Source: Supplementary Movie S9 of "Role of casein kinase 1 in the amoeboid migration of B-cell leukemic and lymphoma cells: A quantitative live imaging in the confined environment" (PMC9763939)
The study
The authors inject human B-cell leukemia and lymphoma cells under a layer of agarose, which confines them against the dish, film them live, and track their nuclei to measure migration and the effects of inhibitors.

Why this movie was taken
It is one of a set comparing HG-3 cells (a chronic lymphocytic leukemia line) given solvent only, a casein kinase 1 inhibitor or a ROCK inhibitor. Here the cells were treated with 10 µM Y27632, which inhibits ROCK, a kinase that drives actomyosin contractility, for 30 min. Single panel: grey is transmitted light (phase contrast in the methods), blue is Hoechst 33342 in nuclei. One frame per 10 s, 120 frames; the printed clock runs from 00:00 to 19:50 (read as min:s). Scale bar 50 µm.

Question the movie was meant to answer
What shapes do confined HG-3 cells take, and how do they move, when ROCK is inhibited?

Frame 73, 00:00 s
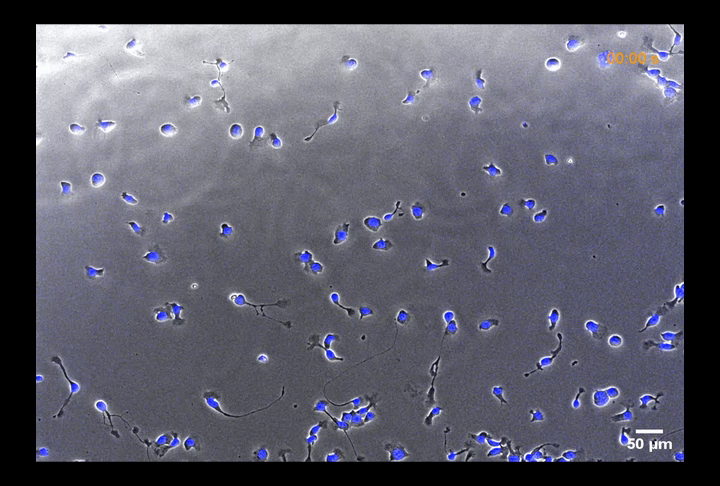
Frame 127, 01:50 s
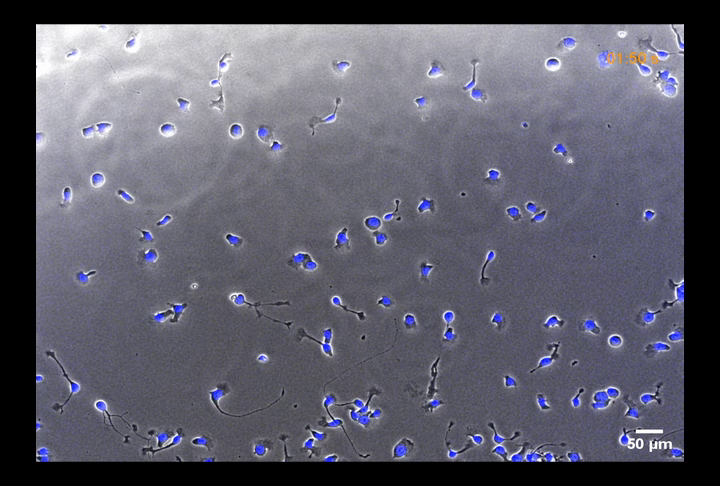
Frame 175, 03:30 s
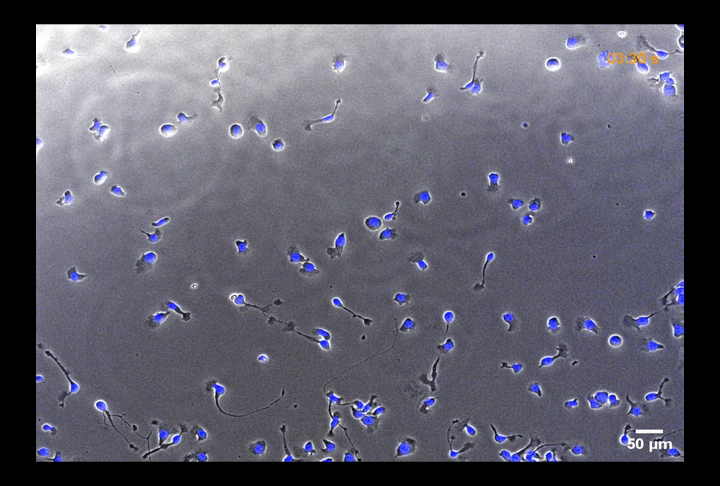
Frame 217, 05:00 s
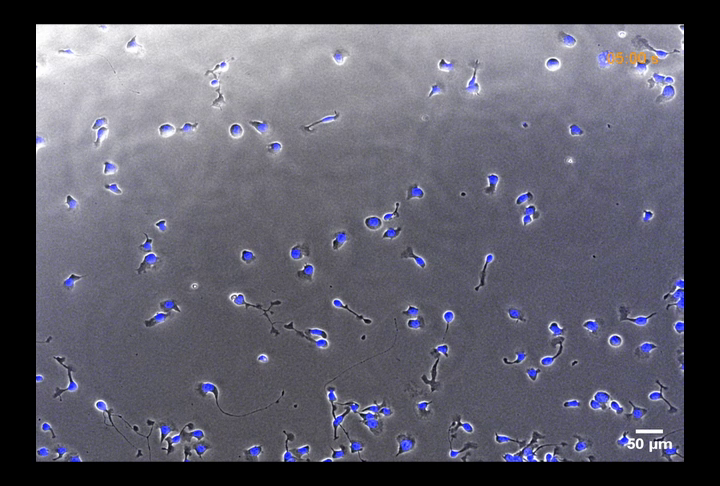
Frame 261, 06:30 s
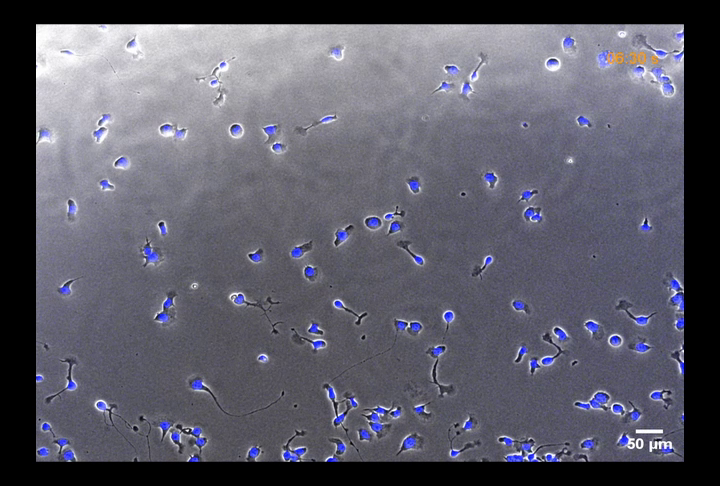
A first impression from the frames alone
A nucleus-free piece shows the same 'front advances, rear stays' defect as nucleated cells. Seen: the piece has no Hoechst signal along its visible length. Its lower pad advances, turns, collapses and is rebuilt over about 20 min, while its pointed upper end stays at one spot and nearby bodies arrive and leave. From about frame 220 to 416 it becomes much longer, like a long-necked cell pulling away from its body. Inference: if it is a detached fragment, a rear that fails to follow does not require a bulky nucleus. The brake could instead be rear adhesion that is not released, which would change the notes' emphasis on failed nuclear transport. Known: anucleate cell fragments and platelets can build lamellipodia. A self-sustaining fragment this long under ROCK inhibition is not mentioned in the background.

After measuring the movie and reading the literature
"Nucleus-free" crawling piece is tethered to a cell
One process that looked like a nucleus-free fragment crawling on its own is joined by a very thin, persistent thread to a nearby round nucleated cell, so it is best read as one of the axon-like extensions the authors already describe under ROCK inhibition, although whether cytoplasm still passes through the thread was not tested.

The first reader saw a Hoechst-negative process whose front crawls while its rear stays put, and argued that if it is detached, the rear-release defect under ROCK inhibition cannot depend on a bulky nucleus. The deciding test, cytoplasmic continuity with a cell, cannot be done in phase contrast. What can be tested is whether a physical link exists.

The description of this one object mostly holds. It has no nuclear stain. Its lower pad spreads, forks, collapses and regrows; length goes from about 100 to 74 to 139 and back to 93 µm. A distal knob breaks off at frame 463-467. The upper tip is nearly fixed but creeps about 15 µm towards the pull.

Isolation is not borne out. In the first frames a hair-thin dark thread runs from the tip towards a round nucleated cell. A second cell initially covers its upper end; as that cell crawls off, a tapering stalk appears on the round cell, aimed at the tip. Median images show the thread to the end. With a path drawn from the images it beats all shifted controls in 10 of 11 blocks; 289-323 fails. In thirds, 12 of 12 lie in the top 2.4% of controls, though 4 miss the 99th percentile. With an automatic path in gap and controls alike, 7 of 7 unobstructed blocks reach p <= 0.01, but in 5 of them some control position scores higher, and 17 of 24 blocks have a nucleus too near to judge.

The best reading is therefore an axon-like extension of a nucleated cell with a very thin neck. At least six neighbours in frame 73, by eye, show body, neck and pad. Similar attached processes occur in Y27632-treated MEC-1 cells and a few in the DMSO control. I have no valid count of them; an automatic census failed. Parentage, continuity and mechanism are untested, and a severed piece on a retraction fibre remains possible at about one in eight.

The authors already describe "axon-like protrusions with moving lamellipodium at their ends", cite this movie, and attribute the elongated adherent shapes to failed uropod de-adhesion. Substrate-anchored tails with a ruffling front are known in ROCK-inhibited T cells, elongated trailing ends in monocytes, and motile nucleus-free leukocyte pieces in lung. The paper's plots follow nuclei only; its track-length supplement would not display.

The object is real, but it cannot serve as a nucleus-free control or separate rear adhesion from nuclear transport. Interest is low.

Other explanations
1. Fragment functionally severed before filming, linked only by an empty retraction fibre: about 0.15. For: the thread is extremely thin and the pad remodels for 20 min. Against: a continuous line to the stalk lasts to the end. Not excluded; needs a dye and bleaching across the thread.
2. Parent is another cell that crosses the gap: about 0.05. At frame 73 a nucleated cell covers the thread's upper end; it crawls away while thread and stalk stay on the round cell.
3. Completely free cytoplast with no link: about 0.03. Against: checks.
4. Weak or out-of-focus nucleus in the piece: <0.02. Hoechst at background.
5. Thread is a display or alignment artefact: about 0.03. Against: median images, shifted controls, debris drift about 1 px; but occasional control positions score as high.
Rivals overlap, so the figures are not meant to sum to one.

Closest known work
PMC9763939 (source; passages read): same movie, same protrusions with moving lamellipodia, same rear de-adhesion explanation; does not discuss thread-like necks or anucleate pieces.
PMC2808253 (nearest other paper opened, passages read): T cells, Y-27632 at 10 µM, mostly with nocodazole, on ICAM-1; the uropod often becomes a long tail attached to the substrate while the ruffling front moves on, usually retracting later. Same uncoupling of front and rear; there the cell body moves with the front.
PMC4848558 (passages read): monocytes; Y-27632 elongates trailing ends, TAT-C3 gives exceedingly long tails on a 2D surface but not in loose 3D matrix.
PMC13419584 (preprint, passages read): neutrophil cytoplasts without nuclear signal migrate in lung capillaries, so nucleus-free motility is known.
PMC4552846, PMC12341899, PMC6841717 (abstracts only): anucleate fragments bleb or migrate.
Left as new: only the detail that in one case the neck is a thread near the resolution limit while the pad stays active.

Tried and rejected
Fixed-profile measurement: guessed path was offset from the thread. Drawn-path ridge test: path came from the same data, hence the automatic-path test. First length segmentation cut the thin neck; the replacement still failed at 343-381. A topmost-dark-pixel tip measure was contaminated by passing cells. An automatic census of Hoechst-negative pieces (11-19 per frame) was discarded: the crops include illumination shading and attached lamellipodia, so there is no valid count of such pieces. The knob detached at 463-467 was considered as a true free fragment: it shifts only a few px and has a fine thread near it.

